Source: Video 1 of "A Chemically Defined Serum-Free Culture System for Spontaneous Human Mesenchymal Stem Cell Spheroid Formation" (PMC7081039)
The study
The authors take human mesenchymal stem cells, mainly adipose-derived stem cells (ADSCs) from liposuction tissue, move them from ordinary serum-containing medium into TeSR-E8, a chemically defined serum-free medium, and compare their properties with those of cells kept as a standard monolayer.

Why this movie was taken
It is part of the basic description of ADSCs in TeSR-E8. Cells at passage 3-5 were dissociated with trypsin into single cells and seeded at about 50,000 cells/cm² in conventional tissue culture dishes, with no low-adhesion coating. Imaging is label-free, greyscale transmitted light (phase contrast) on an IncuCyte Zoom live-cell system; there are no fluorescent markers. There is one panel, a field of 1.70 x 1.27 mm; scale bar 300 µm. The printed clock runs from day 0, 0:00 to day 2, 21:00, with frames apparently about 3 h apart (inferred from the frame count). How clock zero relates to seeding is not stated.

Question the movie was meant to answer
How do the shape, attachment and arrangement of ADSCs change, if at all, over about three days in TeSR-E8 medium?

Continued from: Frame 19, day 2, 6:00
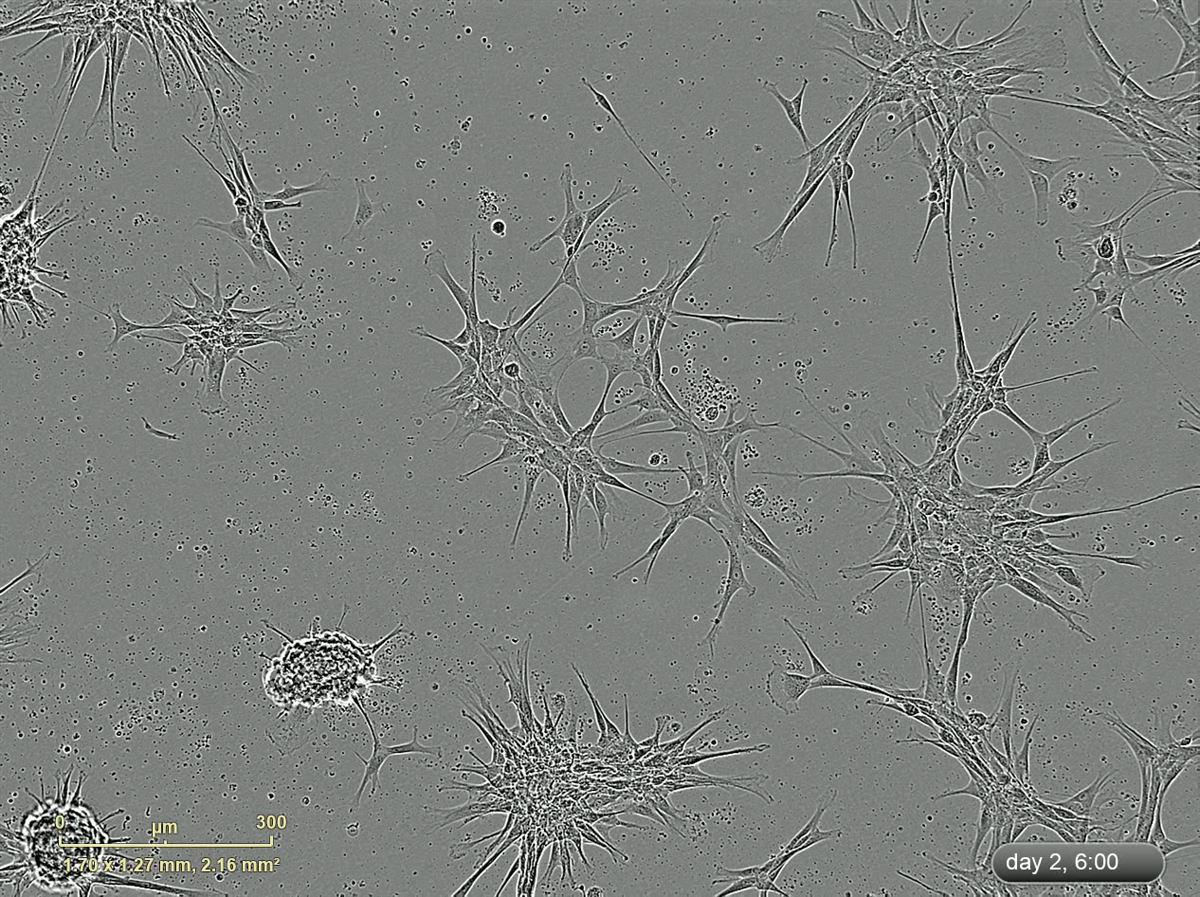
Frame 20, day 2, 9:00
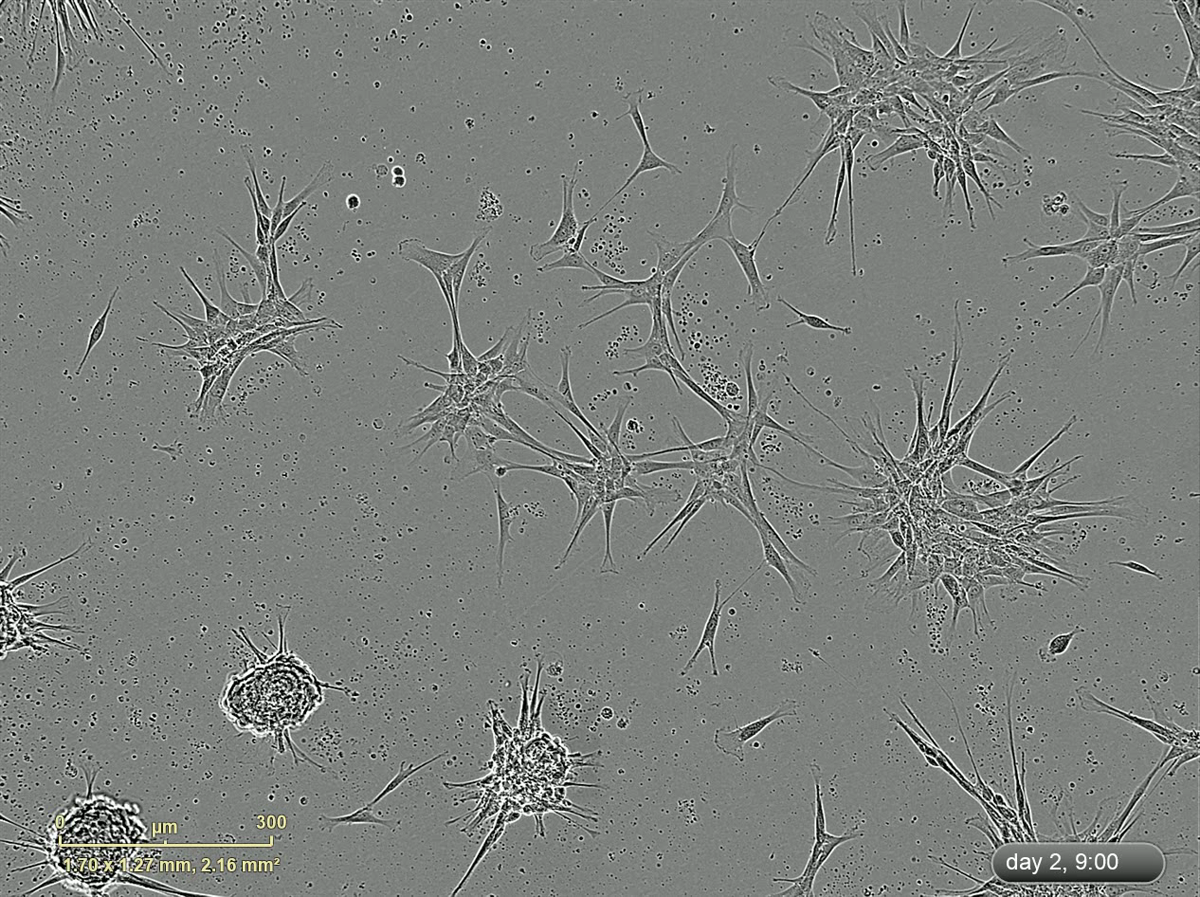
The lower-edge star is now making the same star-to-dome conversion. Within three hours its radial span has fallen from roughly 475 to 220 µm, and its core has become a phase-bright mass still fringed with short, spiky processes. It contracted largely in place, so internal actomyosin tension, rather than towing, probably pulled its many anchors in. The earlier lobed dome has become rounder and moved about 75 µm away from the stellate cell it was tied to. That cell stayed behind and elongated, so the link gave way before the cell's grip on the dish.

On the right, the large star lost both its upper strand and its lower bundle, and the cells below recoiled into taut processes, leaving single spindle cells. It tightened but did not round, so neither release nor cell number alone seems sufficient; rounding may lag until the remaining matrix anchors yield.

The flat left-hand star instead joined the spindle group above it, and the central meshwork gathered into small linked nodes, so merging continues alongside separation.

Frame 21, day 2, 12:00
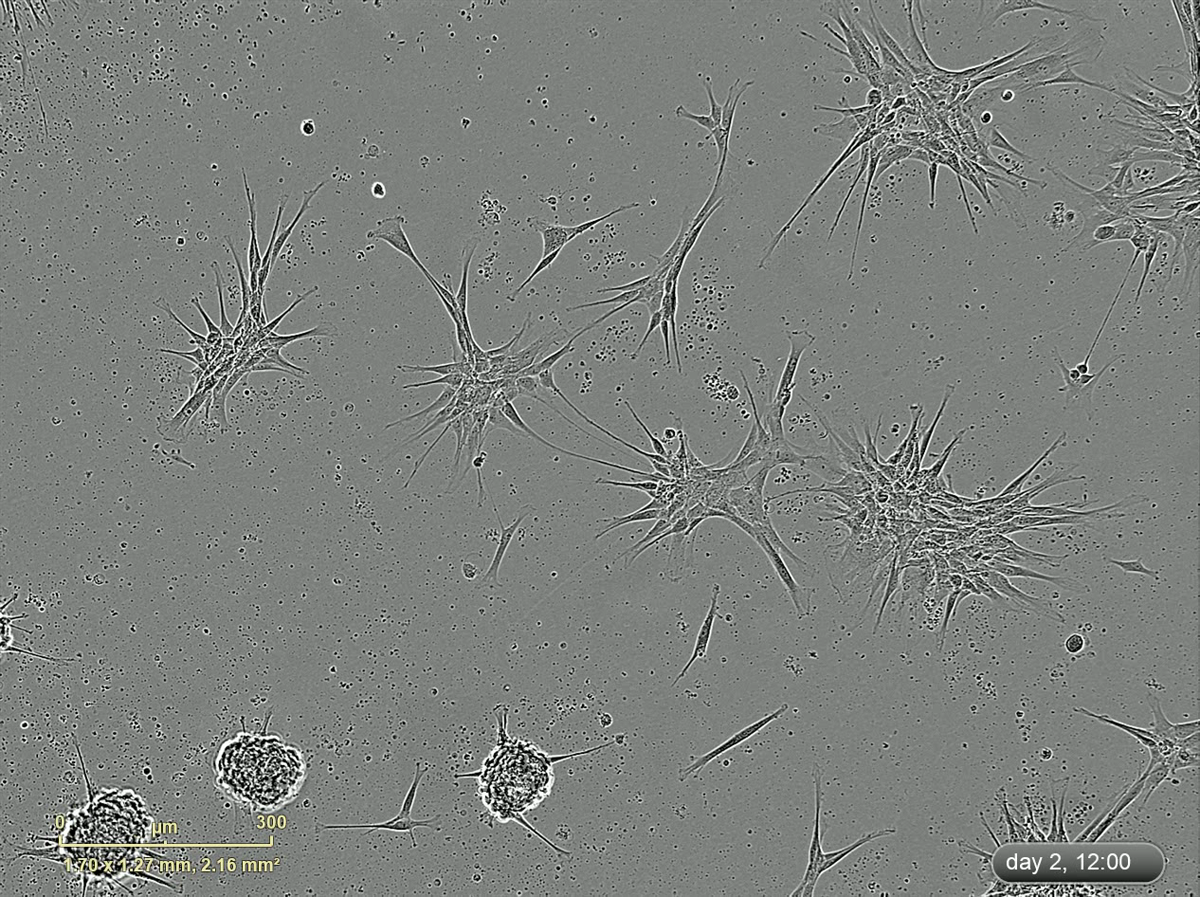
Once rounded, the ADSC domes go on shedding their anchors. The lower-edge aggregate finished its star-to-dome conversion: the dense fringe of spikes is down to a few processes around a smooth core about 105-115 µm across, probably because actomyosin tension drew in or freed the rest. The neighbouring dome became smaller and rounder, about 125 µm wide, while moving about 105 µm toward the side of its former lower processes. No taut cord to another group is visible, so towing is less evident here; short-range pulling on those anchors or crawling by basal cells is plausible, and a weakly attached dome might also drift.

The flat aggregates keep exchanging partners. In the centre, the small linked nodes gathered into a broader star whose fringe now reaches the large right-hand star. Its cord to the upper bundle is gone, while that bundle now links to the left central star. The large star still has not rounded, so contact with new neighbours may help keep it spread. Single spindle cells remain attached, again pointing to collective contraction rather than general loss of adhesion.

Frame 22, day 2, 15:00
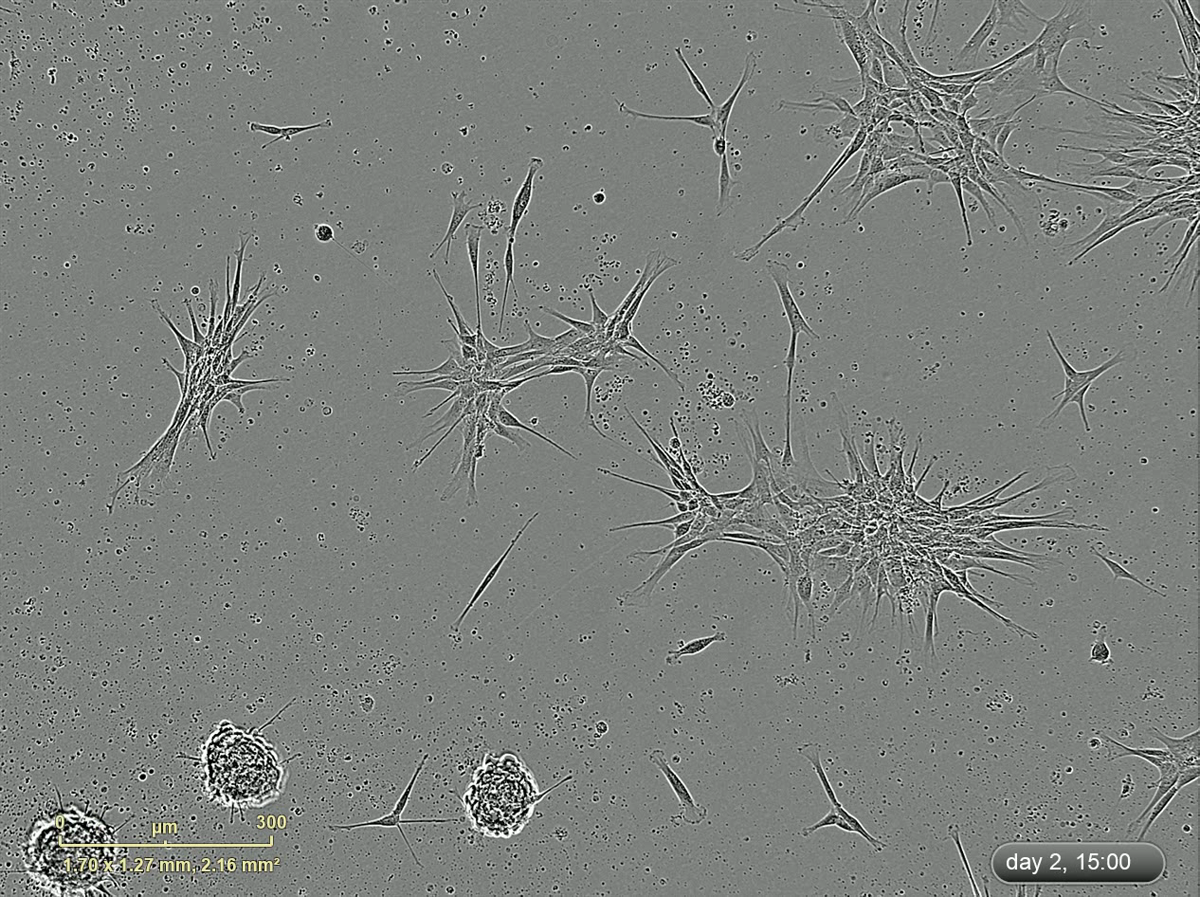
Aggregates are still merging while they are spread flat. The central star and the large right-hand star have joined into one continuous mass roughly 700 µm across, with flat cells filling the former gap and radial processes persisting around its edge. Cell-cell adhesion and actomyosin tension probably drew them together, but matrix anchors still hold. The merged mass has not rounded, so a larger size alone is not enough to make a dome.

Elsewhere links are being traded. The upper bundle let go of its distal cells, which remain as a branched group on the dish, and recoiled into a short, thick cord on the left central star, which lost its long strands to the central one. The left star stretched out a bundle on one side, so protrusion continues despite contraction.

The domes stay compact and shift only about 25-60 µm. One is nearly stripped of processes, but its neighbour carries several fine new ones, which qualifies my claim that rounded domes simply shed anchors.

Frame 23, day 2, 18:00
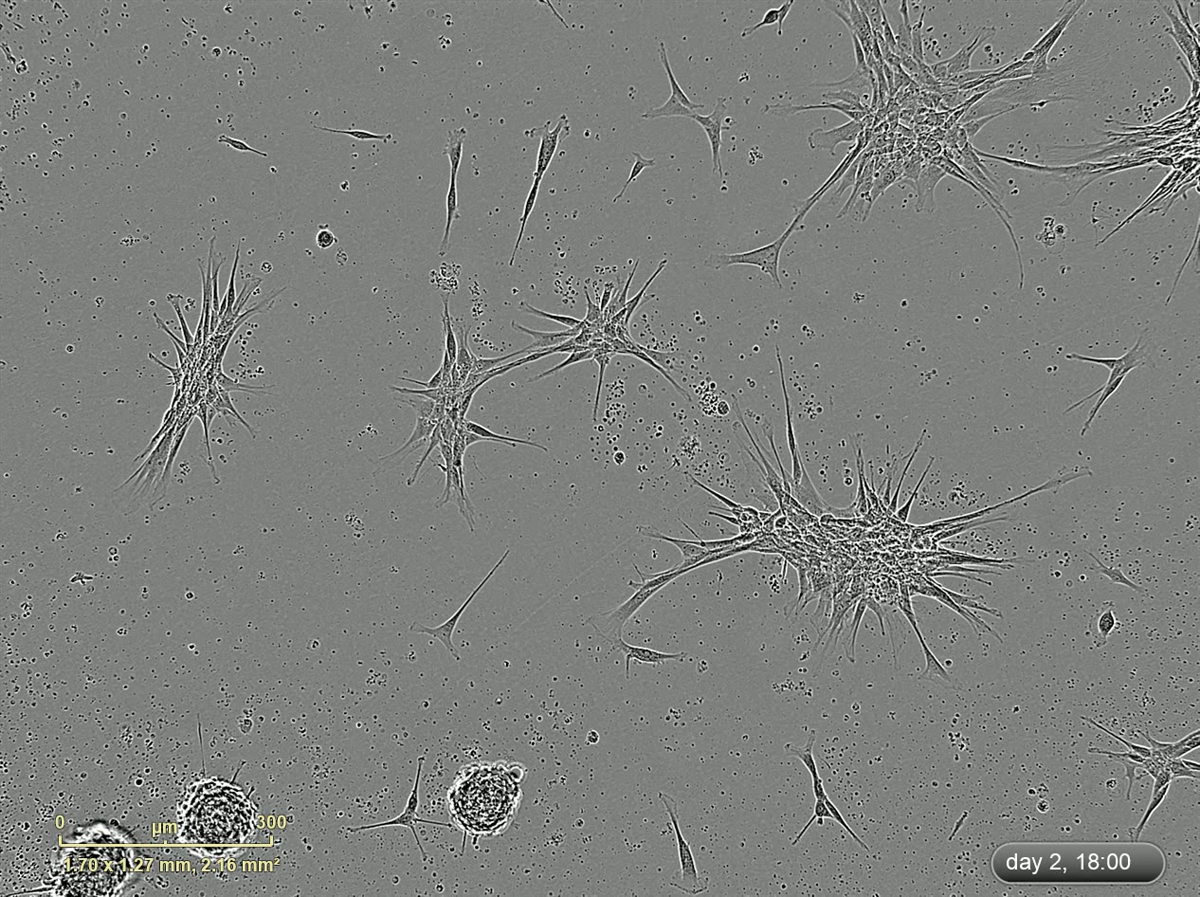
The merged ADSC star is compacting without rounding. Cells bridging its two former centres have become one dense, elongated core, and its upper cord has shortened by about a third, consistent with actomyosin drawing cells inward. Many radial processes remain, so matrix anchors still resist, while one arm has stretched toward a nearby spindle cell.

The short cord that had joined the left central star is not simply being absorbed, as its recoil suggested. It has formed its own radiating node, leaving a narrow bundle between the two; contraction toward two centres probably thinned the link.

The middle dome moved about 85 µm, nearly halving its gap to the corner dome. It trails a thin process roughly opposite its movement, fitting crawling or a weakly held base slipping; no cord links them, so drift remains possible. The other dome has lost its long process, while a single spindle cell has spread a forked end, showing that individual grip persists.

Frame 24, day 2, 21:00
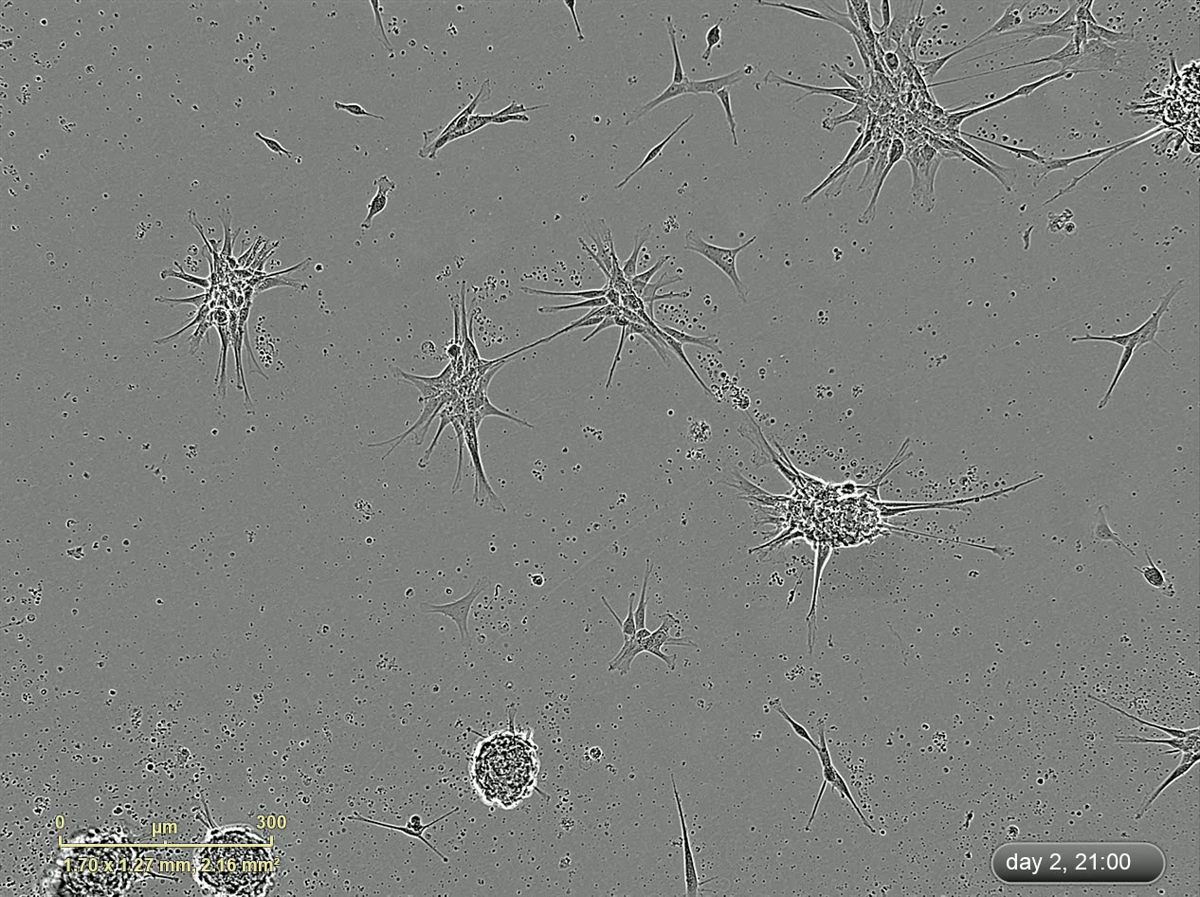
The merged ADSC aggregate is now making the star-to-dome conversion it had seemed to resist, so its earlier flatness was a delay rather than a different fate. Its core has shrunk from roughly 265 µm long to a phase-bright mass about 145 by 95 µm, and most of its fringe is gone. Actomyosin tension probably drew in or broke the anchors, letting cohesion and cortical tension round the core. One arm let go, and its cells now form a small flat star still gripping the dish; a few long processes remain. At the right edge another splayed bundle has become phase-bright, though it is only partly visible.

The far-left star shortened and became more radial, while the two central stars stay spread and joined by a slender link. The middle dome moved about 90 µm and drew level with the corner dome, but a gap remains and they have not joined. The right-hand dome moved only about 20-25 µm over the dish, roughly the other way, so the domes move individually, which argues against shared drift. At the end, domes, flat stars and attached single cells coexist, so aggregation is asynchronous and incomplete.

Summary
ADSC aggregation reflects a contest between grip on the dish and the pull of joined cells on one another, probably driven by actomyosin. At clock zero, attached cells already formed cords and nodes. By day 0, 3:00 these had thickened, and up to 9:00 several cords shortened, lost anchors and packed into phase-bright mounds, including a dome about 100 µm across. Spreading then regained ground: by day 0, 18:00, star-shaped aggregates had merged into a flattened meshwork, which was extensive at day 1, 0:00. The dome stayed compact and moved toward it.

Between day 1, 12:00 and 18:00 the meshwork drew into nodes and its bridges broke. From day 2, 0:00 to 21:00, flat stars repeatedly converted into domes, probably as anchors yielded and cohesion and cortical tension rounded the mass. Meanwhile other stars merged, split or stayed flat, and single cells kept their grip. Aggregation was therefore reversible early, and asynchronous and incomplete at the end.

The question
The movie answers this partly. It clearly shows ADSCs changing from spindle and stellate cells in networks (day 0, 0:00) to a spread meshwork (day 1, 0:00), contracting nodes with broken bridges (day 1, 15:00), and separate stars and compact domes (day 2, 6:00 and 21:00). Attachment decreases mainly within contracting groups; domes lose most processes, while isolated cells remain spread. Full detachment is not shown.

It cannot establish that TeSR-E8 causes this, because there is no serum-medium control here. One field, aggregates crossing its edges, gaps of about three hours and the unknown seeding time limit fate tracing and yield. Viability, stemness and molecular mechanism are not tested.

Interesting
1. Rounding is abrupt but not all-or-none. The dense node became a dome between day 2, 3:00 and 6:00, while smaller released stars stayed flat and the large merged star compacted by 18:00 but became phase-bright only at 21:00. Other stars passed through a stage with a dense core inside a spiky fringe. Neither release nor size alone suffices; anchor strength may set a threshold. The pattern is fairly certain, the cause is not. Test with traction-force microscopy, blebbistatin, graded fibronectin coating and faster imaging.

2. Domes travel and particles mark places they occupied. Late domes moved up to about 100 µm in three hours over the dish without visible cords, while neighbouring domes moved much less or another way. They may crawl on basal cells, and the particles could be adhesion remnants, matrix or debris. Confidence in movement is high, in origin low. Test with membrane and integrin labels, fibronectin staining and faster imaging.

3. Roughly three dozen rounded cells appeared around day 1, 0:00, during re-spreading; about half as many were present three hours later and few by day 1, 6:00. A mitotic wave, perhaps as spreading permitted cell-cycle progress, is plausible (moderate to low confidence). Test with H2B and FUCCI reporters, a death dye and matrix-coated controls.

